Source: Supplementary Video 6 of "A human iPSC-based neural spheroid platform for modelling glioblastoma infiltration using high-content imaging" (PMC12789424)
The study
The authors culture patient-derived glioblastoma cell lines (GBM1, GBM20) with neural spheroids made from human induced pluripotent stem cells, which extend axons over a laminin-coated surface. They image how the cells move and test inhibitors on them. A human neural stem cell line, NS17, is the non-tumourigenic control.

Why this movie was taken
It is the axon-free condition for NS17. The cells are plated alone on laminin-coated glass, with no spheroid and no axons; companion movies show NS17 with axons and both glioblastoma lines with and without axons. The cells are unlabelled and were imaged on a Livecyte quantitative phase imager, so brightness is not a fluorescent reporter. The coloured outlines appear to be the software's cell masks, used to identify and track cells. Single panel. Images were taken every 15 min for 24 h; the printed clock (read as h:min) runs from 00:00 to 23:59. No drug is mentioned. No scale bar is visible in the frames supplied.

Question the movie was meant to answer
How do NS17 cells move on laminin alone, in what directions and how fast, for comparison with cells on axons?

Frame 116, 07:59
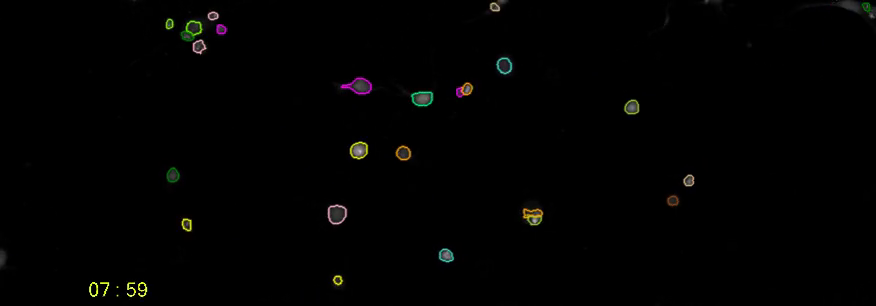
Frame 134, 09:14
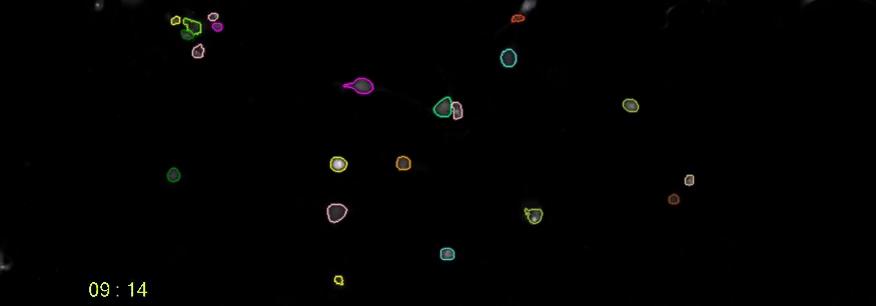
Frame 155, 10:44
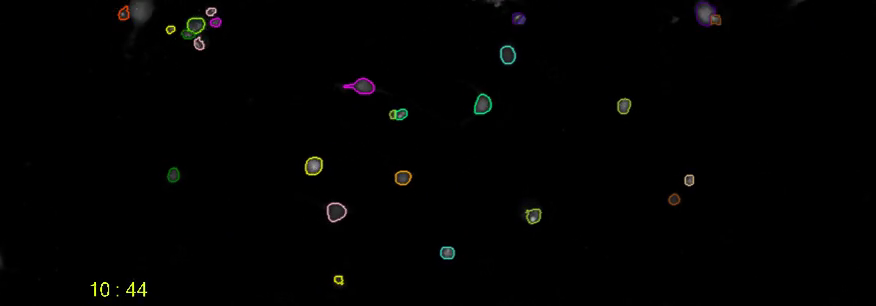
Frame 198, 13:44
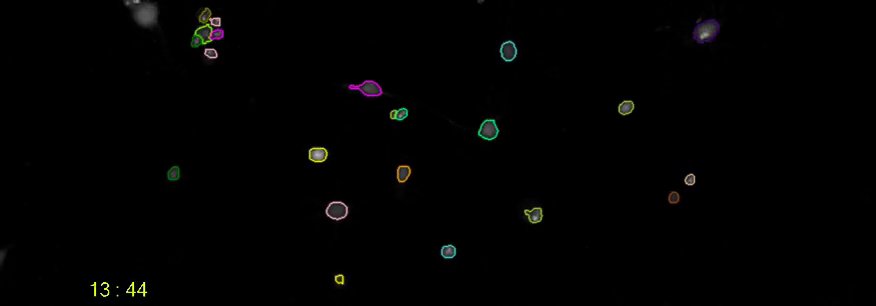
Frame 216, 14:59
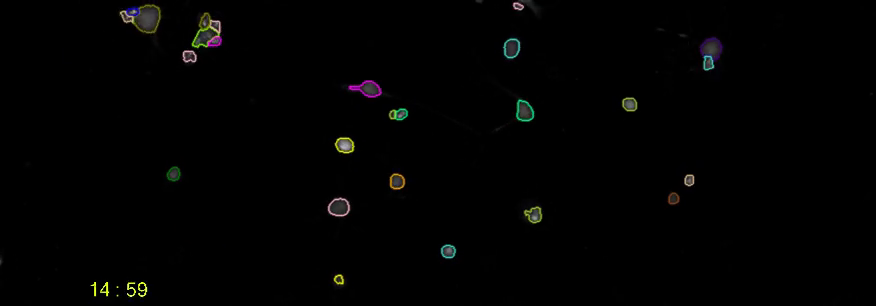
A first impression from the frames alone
A stationary cell's body shifts only while its thin process seems joined to a migrating neighbour. Seen: the spindle-like body holds its place for about 7 h. As the runner passes, the short thin process lengthens along the runner's path. Over the next hours the body shifts by about half its length toward the runner, and its opposite thick process is drawn into a longer neck. The shift levels off around 15:44, close to when the runner's link is lost (after 15:14). The long process then withdraws from its free end while the body stays put. Fixed cells elsewhere rule out stage drift as the main cause. Established: in other systems, neurites can lengthen under towing tension. Inference: one NS17 cell may tow out a neighbour's process and drag its body, so cell-cell links could transmit movement without an axon track. Independent outgrowth that happened to align with the runner is the main alternative.

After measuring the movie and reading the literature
A still cell shifts while touching a passer-by
One neural stem cell that had sat almost still for seven hours moved about half its own length in bursts while a neighbour crawled past touching its thin process, but another slow cell in the same movie did much the same with no visible link at the start, so towing is not shown.

What cannot be tested comes first. These images carry no force, membrane or adhesion signal, and no one cut the link. The tests that could be run speak against steady pulling and leave chance open. This is one cell in one encounter.

The motion itself is real. A spindle-like NS17 cell sits almost still for seven hours. A migrating neighbour passes closest at 7.5 h, and from then the body shifts about 12 px, roughly half its length, toward the neighbour's path, and then stops. Drift is excluded. Its thin process grows to more than 100 px, is bridged by the runner's trailing process in several episodes, and after the link fails withdraws from its free end while the body holds.

The first reader's account needs correcting. The shift comes in bursts, mainly at 7.5-8.25 and 12.5-13.0 h. Body steps do not follow the runner's retreat (rho -0.02). More than 90% is done by 13.25 h, and the body moves 0.3 px while the runner recedes 31 px on a visible link. There is no recoil at link loss. About 1.3 px is gained with no visible junction. The thick process hardly lengthens, because its far end travels along.

Is contact timing special? Two of four contact onsets coincide with outstanding gains. Shifting contact times around the record gives p=0.013 for onsets but 0.08 and 0.09 for linked periods, with times read by eye after seeing the motion. The same movie supplies counterexamples. A slow cell above, quiet for seven hours, then moves 17 px, away from the runner, beginning before any neighbour's process is seen near it. Another moves about 14 px early on with no visible link. In GBM20, one cell lengthens a process and another shifts along its own, each without a visible runner.

I favour contact-associated outgrowth with saltatory translocation (about 45%), since process extension can trigger somal translocation in migrating neurons (PMC11790904). Independent outgrowth and migration is nearly as likely (about 37%). Passive towing of the body is about 15%. The runner may still have drawn out the process, which is straight under the link and swings with it, but that too is inference.

The paper passages, Figs 2 and 3 and both supplements show pooled motility or unrelated assays. Neighbour-carried process extension is known in C. elegans (PMC6400498), and linked human neural stem cells are known (PMC11365985). What would be new is the timed body shift on plain laminin; it needs many encounters against unlinked controls before it means anything.

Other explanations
1. Independent outgrowth and migration that coincided: about 37%. FOR: of 2 slow NS17 cells that could be checked in this movie, both made comparable moves. The upper cyan cell moved 3.5 px net over 0-7 h, then 17 px over 7-14.75 h, upward and away from the runner, starting by about 8 h before a neighbour's process is seen near it at about 9-9.5 h. The pink cell moved about 14 px net in the first 7 h with its own processes and no visible link. In GBM20, one cell lengthens a process from about x=380 to 427 with body shift under 1 px and another shifts about 8 px along its own process with no visible runner. AGAINST: the spindle's two main bursts fall at contacts and its shift follows the linked process.
2. Passive towing of the body: about 15%; drawing out of the process alone is more plausible. FOR: process straight to the runner at 13-15 h and its end swings with it; burst after re-bridging at 12.5 h. AGAINST: step versus runner recession rho=-0.02, p=0.91; 3.6 px moved while runner distance rose 3 px; 0.3 px during 31 px recession; no recoil at link loss (12.0, 12.3, 12.2 px). An adhesion at the kink near (410,103) could shield the body (inference).
3. Drift, registration or mask artefact for the body shift: under 3%. Static objects mostly stay within about 1 px in x; two drift more or change shape (cyan about 5 px in y, yellow-green about 2 px), and were left out of the reference. Largest steps persist with no reference and three others.

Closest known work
Nearest: PMC6400498 (opened), C. elegans amphid dendrite tips attach to migrating epidermis and are carried, extending dendrites while bodies stay largely stationary. Same: migrating neighbour and lengthening process. Differs: in vivo tissue, attachment tested genetically, bodies not moved.
PMC11365985 (opened): human neural stem cells form dynamic nanotube-like links in 2D culture and during migration. Differs: organelle transfer; passages read do not report a linked body shifting.
PMC11790904 (opened): process extension raises tension and triggers somal translocation. Differs: no neighbour.
PMC5561127 (opened): zebrafish olfactory neurons move passively, extending axons from anchored tips. Differs: body moves away from the tip; compression suggested.
PMC7490296 and PMC13237313: abstracts only: saltatory migration; nanotubes by cell dislodgement.
Left as new, if real: a body shift in a stationary neural stem cell timed to touches by a passing sister cell on plain laminin.

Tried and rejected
Steady towing: rho -0.02. Recoil at link loss: none beyond noise. Circular-shift of link periods: p=0.08 and 0.09; contact onsets p=0.013, unadjusted and post hoc. Single-slope breakpoint fit superseded, motion is not linear. Automated path and tip trackers unreliable: a dark stretch near x=398 breaks traces even where the link is visible by eye, so dark gaps do not prove a membrane gap and continuity is not proven either; kymograph and magnified frames used. Spindle mask after about 19.5 h rejected (yellow cell collides). In a check the orange and yellow tracks merged at the end and lime-green is a debris cluster, so none was used as a control; the right yellow-green cell is a mover (52 px in 0-7 h). Some GBM20 tracks in a check contained neighbouring signal and were not used. The NS17 pair at 19.5-22.5 h was not counted, both cells already moving.

